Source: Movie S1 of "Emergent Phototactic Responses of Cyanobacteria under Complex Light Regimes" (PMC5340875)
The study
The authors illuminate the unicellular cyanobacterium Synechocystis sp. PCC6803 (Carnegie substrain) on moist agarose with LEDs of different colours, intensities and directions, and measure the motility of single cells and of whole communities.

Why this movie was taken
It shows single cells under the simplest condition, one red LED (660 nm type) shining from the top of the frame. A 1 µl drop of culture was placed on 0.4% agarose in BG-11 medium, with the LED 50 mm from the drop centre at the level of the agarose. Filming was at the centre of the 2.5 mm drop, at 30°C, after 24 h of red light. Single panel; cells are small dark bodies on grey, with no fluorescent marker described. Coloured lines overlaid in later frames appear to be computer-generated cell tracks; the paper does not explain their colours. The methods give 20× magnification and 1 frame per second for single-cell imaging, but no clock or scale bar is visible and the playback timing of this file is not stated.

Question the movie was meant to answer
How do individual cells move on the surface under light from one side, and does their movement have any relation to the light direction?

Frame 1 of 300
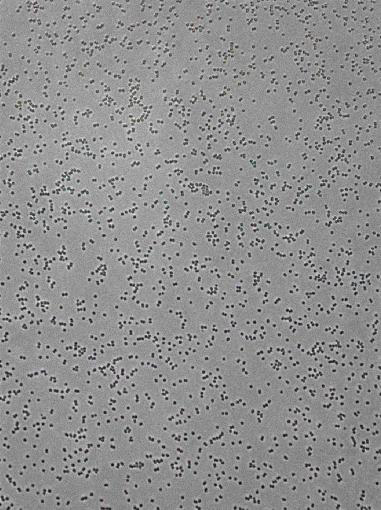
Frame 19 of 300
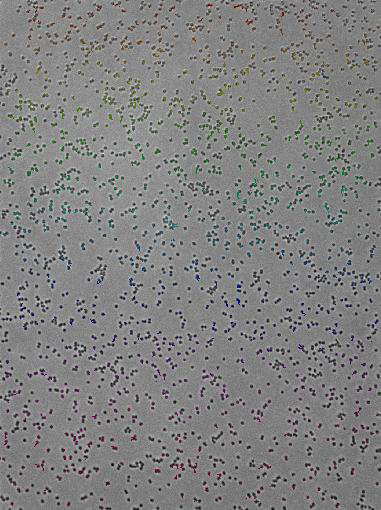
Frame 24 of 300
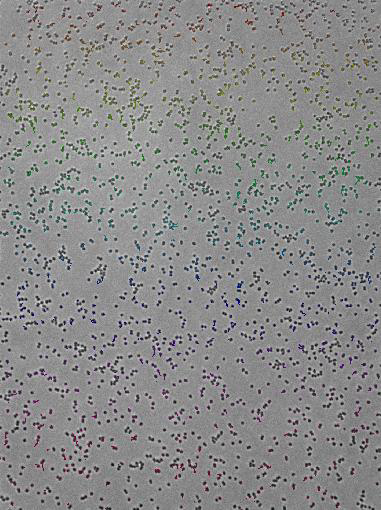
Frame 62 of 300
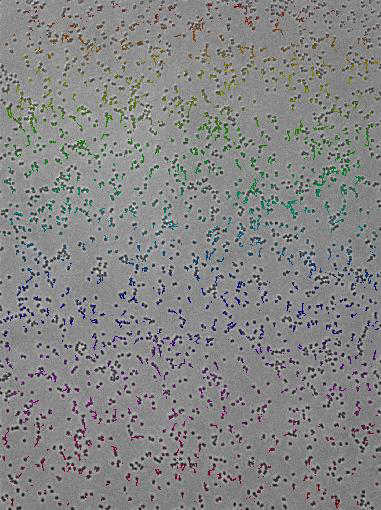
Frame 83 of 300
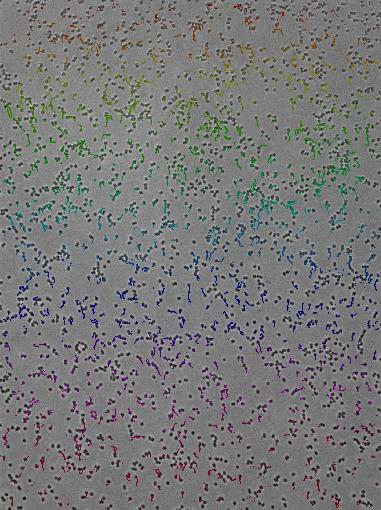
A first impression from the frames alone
Net headings fit one uniform biased walk poorly; responders and non-responders may be mixed. In the notes, 285 cells displaced by over a diameter finished 159 toward the lamp, 92 sideways (two quadrants pooled) and 34 away. If every cell ran the same random walk with one drift strength (a von Mises-like heading distribution), my rough calculation gives about 128 sideways for this toward/away ratio. So too few cells went sideways, and there are relatively too many both toward and away. A mixture of strongly steered cells and cells ignoring the light could give this. So could movement that is easier along the lamp axis in both directions. The counts come from the frames; the model comparison and both explanations are inference.

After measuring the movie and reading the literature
Cell headings: lamp-ward lobe on scattered background
In one movie, 320 of 526 clearly displaced cyanobacteria ended up heading toward the lamp in a narrow lobe while the others were scattered in other directions, a pattern one evenly biased walk does not give, but whether these are two kinds of cell or passing states of one kind is not settled.

Two things cannot be tested here and limit everything below: the lamp was never moved, and the movie lasts only 300 frames. So a light axis cannot be told from a substrate axis, nor a passing state from a fixed trait.

The first reader noticed that cells crawling under one red lamp went sideways too rarely for a single biased walk. That is right. I re-tracked the frames, suppressing the overlay lines, and followed 647 cells through the movie, about a third of those present. Of 526 that moved more than about a diameter, 320 ended toward the lamp, 144 sideways and 62 away. A one-strength von Mises model expects 217 sideways and 33 away and is worse than lobe plus uniform by 78 AIC units; an isotropic one-drift walk also fails. Drift is negligible, and the misfit appears in all parts of the field and every track subset. One caution: in the strictest subsets only 4-5 of 70-85 cells went away, so some away-movers may be tracking errors, although the eight inspected were real.

The headings look like a lamp-ward lobe on a scattered background. The shape does not fix the cause. A one-drift model with larger noise along the lamp axis fits equally well or slightly better, as does a graded spread of drift strength for the full movie. Against easier axial travel, path lengths are equal by heading and short windows lack a rear lobe; for it, step variance is larger along the lamp.

The reader proposed two kinds of cell. Off-axis cells keep their own headings above chance for about 100 frames (196 pairs), and joining half-movie pieces from different cells nearly recreates the full distribution, though not its whole spread. A 300-frame displacement is thus only a few headings, and two fixed kinds are not required. Nor are they excluded. Using all tracks, fixed classes are disfavoured, and 39 of 90 backward cells later headed to the lamp; in cleaner tracks only 7 of 24 to 9 of 27 did, and fixed classes fit about as well. Some apparent switching is therefore lost identity. I favour slow heading exchange at about even odds, by inference.

The source paper plots step angles for this condition and states that cells are heterogeneous, citing a study I could not open. The nearest paper I opened assumes 'toward light with probability p, otherwise random' at each step. What is left is a measurement of that pattern in one movie, with headings that persist. A longer movie with a lamp rotation, re-scoring the same cells, would decide.

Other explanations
1) Two FIXED populations, responders and non-responders (about 0.25). For: points a, d, e; in smooth tracks 200 frames apart fixed classes lose only 0.0-0.4 log units (24-67 cells). Against: all tracks prefer partial retention (q 0.35-0.4; fixed worse by 16-17 log units; 5.3 with another detection threshold), and off-axis cells keep individual headings, which simple random wandering does not give. The retention test confuses class memory with heading memory.
2) Graded variation of drift relative to noise (about 0.1). For: fits the full movie as well as lobe + uniform (AIC 1572.0 against 1570.3), so the reader's own refutation test is nearly met. Against: worse for frames 0-99 (893.9 against 886.6).
3) Movement easier along the lamp axis both ways (about 0.12). For: anisotropic one-drift fits as well or slightly better (1565.6 against 1570.3); 10-frame step variance is 0.333 along and 0.199 across; weak rear rise in the full movie; published step size rises slightly at 0 and +-180 degrees. Against: no rear lobe in 100- or 150-frame windows; median path length is 6.4, 6.5, 6.6 px toward, sideways, away. A mixture also raises the variance along the lamp.
4) Tracker swaps and overlay lines as the whole cause (about 0.03). For: fewer away cells in the strictest subsets. Against: misfit persists there; checks.
5) Patches of shared heading: nearest-neighbour later heading uncorrelated (r -0.10 to 0.14).

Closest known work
Nearest opened: PMC7237038, Menon 2020. Their Synechocystis model has each cell move toward the light with probability p, otherwise in a uniformly random direction. Same lobe-plus-uniform form, but assumed and redrawn at each step; they also simulate mixed cell types. Left as new: a measurement of that form in 526 net displacements of this movie, and heading memory of about 100 frames.
PMC5340875 (source, opened): same experiment; step rose and a heterogeneity statement.
PMC4758948 (opened), Schuergers 2016: 5-min displacements narrow toward the lamp (FWHM about 30 degrees), said not to be a biased random walk; the source paper contrasts the Moscow substrain with its Carnegie one. Here scattered headings coexist with the lobe.
PMC4390813 (Chau 2015, ref. 10; tried, NOT readable): cited by the source for population heterogeneity; it may already report this.
PMC9090330 (opened): rose plots in Thermosynechococcus, 50 cells, another species. PMC3763999, PMC8609350, PMC5388807, opened: single-bias model, review, commentary; no mixture found in the passages read.

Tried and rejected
Von Mises and isotropic one-drift. Opposite lobe instead of uniform floor (worse by 22-38 AIC in partial windows). Camera drift, crowding and patches as the cause. My first test seemed to reject fixed classes; cleaner tracks weakened it, so it is withdrawn. Not runnable: lamp rotation, dark control, longer movie, second droplet.

